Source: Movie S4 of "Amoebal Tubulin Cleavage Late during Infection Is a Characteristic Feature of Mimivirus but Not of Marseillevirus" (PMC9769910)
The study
The authors infect the free-living amoeba A. castellanii with one of two giant DNA viruses, Mimivirus or Marseillevirus, and compare what happens to cell shape, actin, tubulin and the host cell over the infection.

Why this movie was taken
It is one of the live recordings of amoebae infected with Mimivirus, made between 16 and 24 h after infection. Images are greyscale differential interference contrast (DIC) from a Zeiss LSM 780; no fluorescence colour is seen in the frames. For this late stage, cells were kept in PYG medium without the agarose used to slow them in early recordings. The movie is a small region cropped from a larger field made by tiling and stitching, so a straight seam may be an artefact. One panel, 29 frames, 260 by 259 pixels. No clock or scale bar is seen in the frames checked; the frame interval is not given. Identification rests on the file caption and order.

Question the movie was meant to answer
What happens to Mimivirus-infected amoebae late in infection, and how do new virus particles leave the cell?

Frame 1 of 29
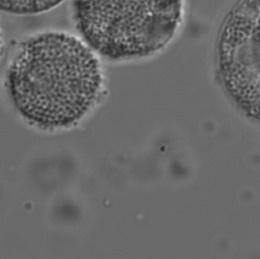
These are Acanthamoeba castellanii late in Mimivirus infection. A healthy trophozoite crawls with an actin-rich leading edge and spiny acanthopodia, cycles a contractile vacuole, and feeds by phagocytosis, the route Mimivirus is known to exploit. From other work, the virus then builds a cytoplasmic factory that replicates DNA and assembles fibril-coated particles roughly 0.7 µm across, large enough to see by light microscopy. The movie asks how such a loaded host ends and how its progeny get out, whether by sudden lysis or by gradual release from a cell that stays whole.

At this point the amoebae are rounded and show no acanthopodia or spreading edge, which fits loss of normal actin-driven shape. The complete cell is packed almost to its margin with evenly sized granules about one-twentieth of its width, the proportion expected for virions, so many are probably progeny, though DIC cannot separate them from host granules. Its outline is still continuous, so it has not burst. The neighbour touching it keeps a smoother, granule-poor area to one side, and the amoeba farther off holds a rounded inclusion that could be a factory, nucleus or vacuole. A few similar granules sit on the full cell's surface and others lie free in the medium; they may be released virions, but their origin predates this frame.

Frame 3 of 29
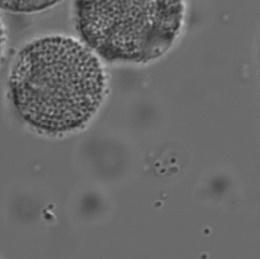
The virus-filled amoeba is holding its progeny inside rather than bursting. Its outline stays continuous, its diameter hardly changes and its granules remain tightly packed to the margin, so neither swelling nor rapid emptying has begun. The plasma membrane and whatever cortex remains beneath it are probably still a working barrier.

Several granules on its lower and outer edge keep nearly the same places as the cell shifts slightly, so they are attached to its surface rather than drifting past. If they are virions, their fibrils could be holding them to surface sugars; whether they left this cell or landed on it from elsewhere cannot be told.

The distant amoeba leaves the field while still rounded and without visible pseudopodia, which suggests a poorly attached cell carried by the medium rather than crawling. The neighbour stays in contact with the full cell. Free particles have changed places and a small group has come into focus, but no cell is seen shedding them, so drift and focus explain them as well as new release.

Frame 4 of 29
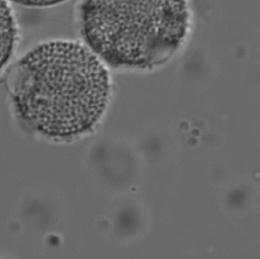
The virus-filled amoeba's surface has begun to separate from its packed contents. On the side facing away from its granular neighbour, a thin, smooth membrane now bulges outward around clear cytoplasm, where granules reached almost to the margin before; a fainter clear strip lies just below it. This is probably a bleb: where the cortex weakens or the membrane lets go of it, internal pressure pushes fluid cytosol out. The granules stay behind as a cohesive mass, perhaps too crowded or enmeshed to follow. A contractile vacuole pressed against the surface, a clear pseudopod, or a cell rotation revealing an older bulge could look alike.

The membrane looks unbroken and no granules spill out, so this is not yet release, though my view of an evenly holding cortex now needs qualifying. The neighbour's clear area also has a thin curved edge, so it may be a similar bleb. Another granular amoeba has come in beside the bulge, still rounded, probably carried by drift.

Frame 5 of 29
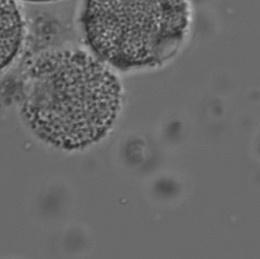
The virus-filled amoeba has probably ruptured, most likely through the bleb. The thin bulging membrane is gone, the margin there is open and ragged, and granules of the same size as those inside now lie just outside, beside the former bulge and in the gap toward the neighbouring amoebae. A retracted bleb or discharged vacuole would not explain the lost margin and nearby particles together, though drift could have brought some of them.

Within the cell, the near-regular packing has loosened and granules stand farther apart, especially near the breach. The weaker bright rim fits cytosol leaking out and medium entering, although focus may contribute. Most granules stay in a rounded mass of nearly unchanged diameter, so this is lysis without explosive emptying; cytoskeletal remnants or crowding may be holding them back.

The granular neighbour keeps its smooth-edged clear pocket, which supports a bleb and shows that bleb formation need not lead at once to rupture.

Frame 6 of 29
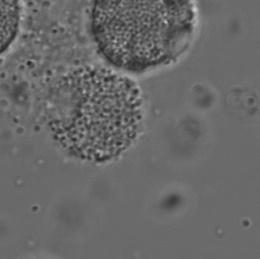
The ruptured amoeba is now spilling its progeny through one side. Virion-sized granules, scarce there before, are scattered singly through the medium beyond the breached margin and into the gap between the amoebae, thinning with distance. This makes rupture more secure than in my last note, and drifting debris a poorer explanation for most of these particles.

The side facing the spill has become a smooth, granule-poor bay open to the outside. It is probably partly space vacated by escaped virions, but a paler patch was already there, so an exposed virus factory remnant is also possible. The remaining granules stand farther apart and resolve individually, and the cell's edge has lost contrast compared with its intact neighbour, as expected if cytosol has leaked out and medium has replaced it.

The mass still keeps a rounded outline and has not swollen, so internal pressure is probably spent. Release now probably depends on diffusion and gentle flow, slowed by cytoskeletal or membrane remnants. The neighbour's clear pocket remains closed.

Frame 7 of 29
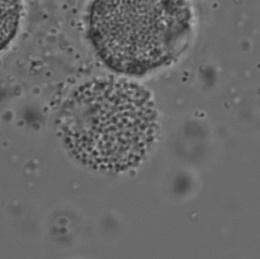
The ruptured amoeba is now a leaky ghost, still holding most of its progeny while the crowding inside relaxes. The virion-sized granules stand farther apart and resolve one by one, yet the mass stays round and is at most slightly wider. Diluted cytosol probably lets them separate, though a focus shift may sharpen them. Around the far side they still line up in a smooth arc, so some envelope or cortical remnant probably retains them there.

The pale bay now needs correcting: I called it open to the medium, but a faint curved edge and a few granules now border it, so it may be partly enclosed by torn membrane. That makes a factory remnant more plausible, without excluding vacated space. Granules just outside this edge fit continued leakage on the breached side.

Pairs and small clusters also appear on the opposite side, perhaps virions held together by their fibrils, but drift could have brought them. The granular neighbour remains intact, its pocket closed despite contact with lysed contents.

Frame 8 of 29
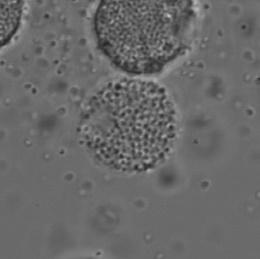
The ruptured amoeba still behaves as one cohesive body, with slow loss of progeny rather than collapse. It has shifted sideways beneath its neighbour by about a fifth of its width, yet it keeps its round shape and nearly the same diameter, so something still binds or encloses the granules, probably torn membrane, cortical remnants or fibril contacts between virions. The granules just outside the breached side are fewer, and single particles are scattered widely through the medium, which fits dispersal by diffusion and flow, with passing debris mixed in.

The pale bay moves with the mass and stays granule-poor, now bordered by a clearer arc of granules. Loosened virions would be expected to wander into empty fluid, so this favours a gel-like factory remnant or a closed vacuole over vacated space.

The neighbour stays dense and sharply edged where the two meet, but its pocket's thin outer edge is no longer distinct and a few small particles lie beside it. That may be early failure of the bleb, or only rotation or focus.

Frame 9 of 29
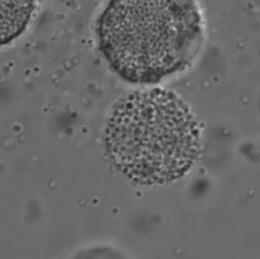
The ruptured amoeba keeps most of its progeny in a round body of almost unchanged diameter, even as it slides farther past its neighbour. A faint, thin edge lies just outside the granules on the side nearest that neighbour, so a leaky remnant of plasma membrane or cortex may enclose them, though DIC edge contrast could mimic it.

The pale bay is no longer visible, and separate granules now occupy the mass nearly evenly. Loosened virions may have moved into that space, which would weaken my case for a gel-like factory remnant; equally, the body may have rolled and carried the bay out of focus. Its identity stays open. A few granules lie free beyond the far margin, consistent with slow shedding or with drift.

The neighbour's clear pocket again shows a thin, continuous outer edge, so its apparent loss in my last note was probably rotation or focus, not bleb failure. That amoeba still looks intact.

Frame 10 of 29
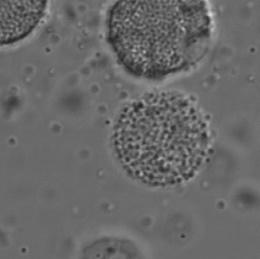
The ruptured amoeba is coming loose at part of its margin while most of its progeny stay together. On the side toward its neighbour and along one flank, granules now stand slightly proud of the rounded mass, and the thin edge I saw there is hard to follow. On the opposite side they still line up in a smooth arc. Retention is therefore probably uneven, with envelope or cortical remnants holding better on the far side, though rolling could also have turned a rougher face into view. The body's width is nearly unchanged, so shedding remains slow.

The gap to the neighbour has widened, so nothing visibly tethers the two. The amoebae have shifted in roughly the same direction, which points to drift rather than crawling. The neighbour keeps its dense granules and thin-edged pocket, so it still appears unlysed.

More of another rounded amoeba has entered the field. It shows a few inclusions but no virion-like packing, so it may be at an earlier stage, uninfected, or seen at a different focal level.

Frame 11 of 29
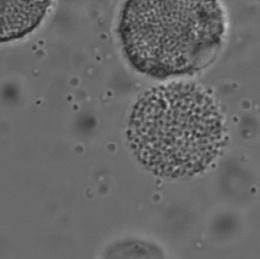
The ruptured amoeba has reached a slow phase: its progeny stay together as a round body of unchanged width, with no new wave of release. Along the flank near its granular neighbour, a thin, smooth edge now runs just outside the granules, supporting a leaky remnant of membrane or cortex. A few granules lie just beyond the opposite flank and the far margin, which fits continued shedding of single virions, but drifting particles could look the same.

Inside, the dark clump near the neighbour now appears as a short curved body, larger than one granule. It could be a folded membrane, a host organelle remnant or virions stuck together; slight rolling or refocusing probably exposed it.

The gap to the neighbour has narrowed again, so its earlier widening was passive movement, not progressive separation. The neighbour stays dense, and its clear pocket is still closed by a thin, unbroken edge, so this probable bleb has been stable through many frames.

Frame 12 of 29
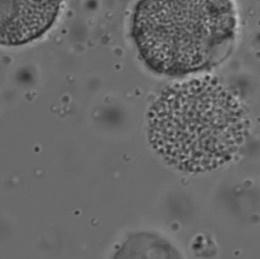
The ruptured amoeba is still loosening slowly: its width is nearly unchanged, but where it meets its granular neighbour, several virion-sized granules now sit apart from one another at the edge of the mass. The thin edge I saw just outside the granules there is no longer clear, so any membrane or cortical remnant is probably patchy, although rolling could have turned a different face into view. The short curved body has also lost its outline, which fits rolling or refocusing better than its breakdown. The opposite margin keeps its smooth arc of granules.

The body slid farther than its neighbour in the same direction, so the two are not rigidly joined. The neighbour's pocket stays closed beside the loosened granules.

More of the granular amoeba to the other side has drifted in, exposing a smooth, granule-poor area among its granules. That could be a virus factory, the nucleus or a vacuole; DIC alone cannot say which.

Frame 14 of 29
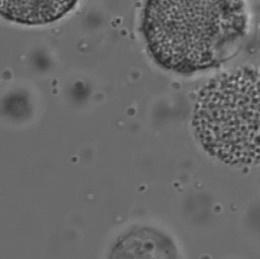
The ruptured amoeba is being carried past its neighbour as a loose but coherent package of progeny, with no new burst of release. It has moved about half its width and partly left the field, while its neighbour moved much less; passive drift explains this better than crawling. Its visible margin stays round and its height nearly unchanged, so membrane or cortical remnants, or contacts between virions, probably still hold the granules through this movement. One or two granules lie just outside, consistent with slow shedding or passing particles.

A pale, granule-poor patch briefly reappeared on its outer flank before that side left view. This supports rolling, rather than virions filling the space, as the reason the earlier bay vanished, if it is the same structure.

The neighbour remains densely packed and its thin-edged pocket closed. The dark wedge along its lower margin has been there since the start of the recording, so it is a stable feature and not a new sign of damage: perhaps host cytoplasm pushed aside by virions, or material stuck to the surface. The smoother amoeba below shows several inclusions without virion-like packing, so its infection stage remains unknown.

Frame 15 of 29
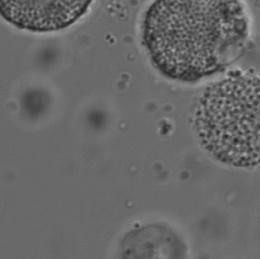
The ruptured amoeba is still shedding slowly, if at all: its visible part keeps its round outline and size, and most granules stay with it. Along the outer flank the granules look more separated and the edge less crisp, while the opposite lower margin keeps a tidy arc, so retention still seems uneven, though rolling or focus could produce this. A dark cluster of two or three virion-sized granules now sits in the gap to the neighbour, and an irregular clump lies free in the medium. Some progeny may therefore leave stuck together, perhaps by their fibrils, but neither clump was seen detaching.

The neighbour stays densely packed and its pocket closed, with one granule at the pocket's edge, inside or on the surface. Its dark wedge moved with it and kept its shape, which makes it part of the cell or firmly attached, not passing debris.

The smoother amoeba below now has a virion-sized particle at its surface, possibly adhering; no uptake is visible.

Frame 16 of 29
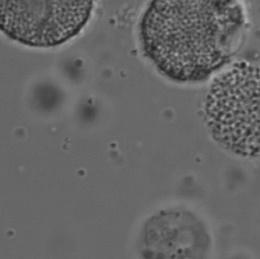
The ruptured amoeba keeps its progeny together and shows no new burst of release. Its visible part stays round and almost the same height, with only an occasional granule just beyond the outer flank, so membrane remnants or virion contacts probably still hold most of the load. The dark cluster in the gap is no longer separate. One dark granule sits on the mass there, but I cannot tell whether the cluster dispersed, joined it or left focus.

The packed neighbour and the granular amoeba opposite keep sharp, continuous edges, and the neighbour's pocket remains closed. Heavy virion loading therefore need not mean immediate lysis, and cells within one small area are lysing at different times.

More of the smoother amoeba has drifted in, with a pale rounded area and several virion-sized dark granules within its outline or at its surface. It could be an earlier infection, a host with adhering virions, or a largely emptied ghost. Its weak edge fits a ghost, but defocus could also cause it.

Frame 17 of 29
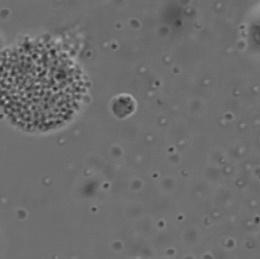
The recording jumps here: every amoeba has changed place at once, so this is a shifted view, a time gap or another field, not crawling. The large granule-filled body resembles the ruptured amoeba in size and loose packing and could be its opposite side, but I cannot confirm its identity or call its differences progress.

Whichever cell this is, its progeny are leaving unevenly. On the upper flank, virion-sized granules stand apart and trail outward without a continuous edge, while below they keep a smooth arc, probably held by membrane or cortical remnants or by contacts between virions. Many similar particles lie singly in the surrounding medium, as expected if lysed amoebae seed it with virus, although debris is probably mixed in.

A small round body, about a quarter of the large one's width, has a sharp, continuous edge and dark contents. It may be a resealed, membrane-bound host fragment carrying some virions, but a small cell or contaminant would look alike, and its formation was not seen.

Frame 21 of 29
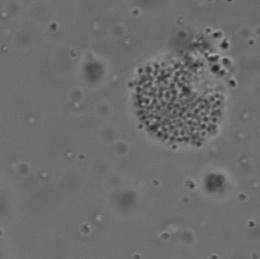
The ruptured body now seems to be losing material through one weakened flank while the rest keeps its virus load. The loose fringe there changes little at first, then within about one frame a compact granular clump stands beside it and a pale, granule-poor bay appears beneath. By the end the clump has broken into separate dark granules around the bay's outer side. This probably reflects local failure of whatever binds the progeny, but a blurred object drifting toward that flank just beforehand may have supplied the clump, and rolling or refocusing could have exposed the bay. Some dark granules look larger than those inside, so they may be virion clusters or host vesicles.

The body's width is nearly unchanged and its far side still keeps a rounded arc, so the loss remains local.

The small round body loses its sharp edge and looks lobed, then granular, making a particle cluster more plausible than my resealed fragment, though focus also changes.

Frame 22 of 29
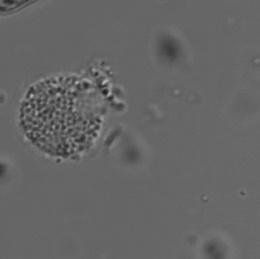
The ruptured body keeps its leaking flank and its load together although its surroundings have been replaced. Everything changes place at once here, so the body's own large displacement is a shifted view or time gap, not movement. Across that change the pale, granule-poor bay still opens on the same flank, with the larger dark granules lined along its outer side and the finer clump just above. Passing debris would not be expected to stay when nearly every free particle has been exchanged, which makes torn membrane, cytoskeletal remnants or sticky virion fibrils likely tethers. The unchanged orientation also means the bay is not simply appearing through rolling here, though vacated space and a factory remnant both remain possible.

The rest of the body still holds virion-sized granules within a smooth arc, but it is about a tenth narrower and the granules sit closer together. It may have lost part of its load and drawn in around the rest, or focus may now cut it at a different level; across the gap I cannot say how fast any loss occurred. Nearby free particles are far fewer, probably carried off by flow or simply outside this view, since virus uptake would need cells close by. A short rod beside the body may be a bacterium or debris. Another cell entering at the edge has a sharp, continuous boundary, so it looks intact.

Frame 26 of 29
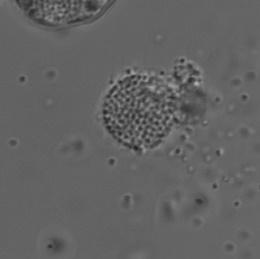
The ruptured amoeba now seems to be pushing out a large piece of its contents beside the virus load. The pale area first lies among the granules, then projects past them, and next appears as a rounded, thin-edged body about a third of the mass's width before blurring. Vacated space would have no such edge outside the cell, so that explanation for this bay now looks unlikely. A virus factory remnant, vacuole, nucleus or membrane bleb could fit; rolling may also have brought an already protruding body into profile. The granular clump stays beside it, supporting tethering.

Virion-sized particles become numerous on this same side, densest near the cell and spreading outward, which fits renewed local release, although drifting particles contribute. The main mass is slightly narrower but remains round and tightly packed, so most progeny have still not left.

The granule-filled amoeba entering nearby keeps a smooth, continuous margin, again showing that a heavy load can precede rupture.

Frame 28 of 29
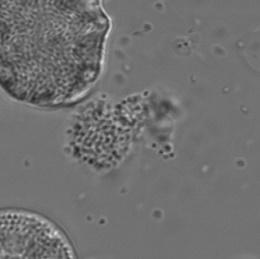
The ruptured amoeba is now coming apart as linked pieces rather than spilling all its progeny at once. The surrounding cells are replaced twice in this stretch, so the view or the time jumps, and continuity rests on the same unusual pairing: a virus-filled mass with a pale body attached. That pairing persists while the pale body lies at different angles around the mass, which supports a real, tethered structure rather than a stray particle. It first appears rounded and thin-edged, about half the mass's width and fringed by dark granules, then blurred and irregular, as if collapsing or leaving focus. Its grey, faintly textured interior fits a virus factory or nuclear remnant better than a clear vacuole. The thin edge would favour a nucleus, because electron microscopy of an early factory found no membrane around it [PMC1828621], but neither identity is proven.

The main mass is roughly a fifth narrower than before the first of these jumps and has lost its smooth retaining arc. Single granules stand out around much of its edge and a granular lobe extends toward the pale body, so membrane or cortical remnants are probably failing more widely, though defocus and the unseen interval contribute.

Another granule-filled body shares one view and has a similarly ragged margin, probably a second lysed host. The two amoebae present at the end keep continuous edges, one around virion-sized granules, again showing staggered lysis.

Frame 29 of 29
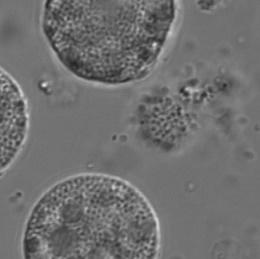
The ruptured amoeba is fragmenting further, yet a rounded core of progeny still holds together. The pale, thin-edged body beside it is no longer recognizable; a ragged chain of dark granules and blurred clumps now trails from the same flank. The pale body may have collapsed, leaving tethered virions and host debris, but turning or defocus could also hide it. The core looks nearly a fifth narrower, and only its middle granules are sharp, so focus prevents me from counting all of this as loss.

The three large amoebae around it keep smooth, unbroken margins. The lower one is filled with virion-sized granules right to its edge and holds a few rounded, granule-poor areas that could be virus factories, nucleus or vacuoles. A heavy load alone evidently does not set the moment of rupture.

Overall, the movie supports asynchronous lysis: early local membrane failure, a limited spill, then slow, piecemeal release from a cohesive remnant. The view jumps several times, however, so the early and late ruptured bodies may be different cells.

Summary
*Acanthamoeba* normally crawls on an actin-rich front and takes in particles by phagocytosis. Other work shows that Mimivirus enters this way, then builds a cytoplasmic factory that fills the host with fibril-coated virions [PMC1828621]. In this movie, within the 16–24 h window (no clock or frame interval, so frames serve as times), the amoebae are rounded and show no clear crawling. One packed with virion-sized granules stays whole in frames 1–3, gains a probable bleb at frame 4, has probably ruptured by frame 5, and by frames 6–7 has granules scattered beyond its breached side. At rupture the granules in focus inside it thin by about a fifth to a quarter while its width barely changes; the intact neighbour shows no such drop. The contents then stay together as a round mass while visible through frame 16. The view jumps at frame 17 and again at frames 22, 27 and 28. From frame 17 a lysed body of the same width, perhaps the same cell, leaks from one flank; it is about a tenth narrower from frame 22, carries a pale attached body (clearest in frames 25–28) and is fragmenting at frame 29. That last core is only about three-fifths as wide as the early mass, which could mean lost progeny, a different cell or focus. Neighbouring granule-filled amoebae stay intact.

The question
Late in infection, loaded amoebae stay rounded, and individual cells lyse at different times. Here progeny probably leave after local failure of the membrane: a limited spill through one side, then slow, piecemeal loss from a remnant that holds together. I saw no sign of explosive emptying or of virions budding from intact cells. This is not the usual exit: the authors' captions call bursting the fate of most cells and slow release rare, and in their companion recording a loaded cell throws a broad fan of granules out within one frame, with free particles about four times denser at their peak than here. The movie therefore answers the question for the minority route. Frames 3–7 best show the change from whole cell to leaking ghost, frames 7–16 show retention, and frames 21–29 show fragmentation. DIC cannot prove that granules are virions or show the membrane tear itself; drift, focus changes and the view jumps prevent any total count or rate of release.

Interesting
1. The ruptured amoeba keeps most granules in a round mass. The bursting cell in the companion recording also leaves a rounded granule mass, so the two routes may differ in the size of the first spill more than in retention. Cytoskeletal remnants, torn membrane or virion fibrils may bind the granules. Retention is fairly certain; its cause is not. Membrane, actin and tubulin labels would test it, as would a Mimivirus strain lacking fibrils.

2. One neighbour keeps a probable bleb through frame 16, while the other cell ruptures within about a frame of bulging. Blebs may rupture only when the cortex fails to re-form beneath them. I am moderately sure of the contrast, less of the bulges' identity. Live actin and membrane reporters with a dye excluded by intact cells would separate bleb, vacuole and breach.

3. The pale body attached to the late remnant could be a virus factory or nucleus that outlasts lysis and tethers virions. The companion early recording shows a large granule-poor area inside loaded cells, which fits a factory, but the thin edge here would suit a nucleus better, since an early factory showed no membrane in electron microscopy [PMC1828621]. The attachment is likely, the identity uncertain. DNA staining with factory and nuclear-envelope markers, in cells tracked without view jumps, would decide.

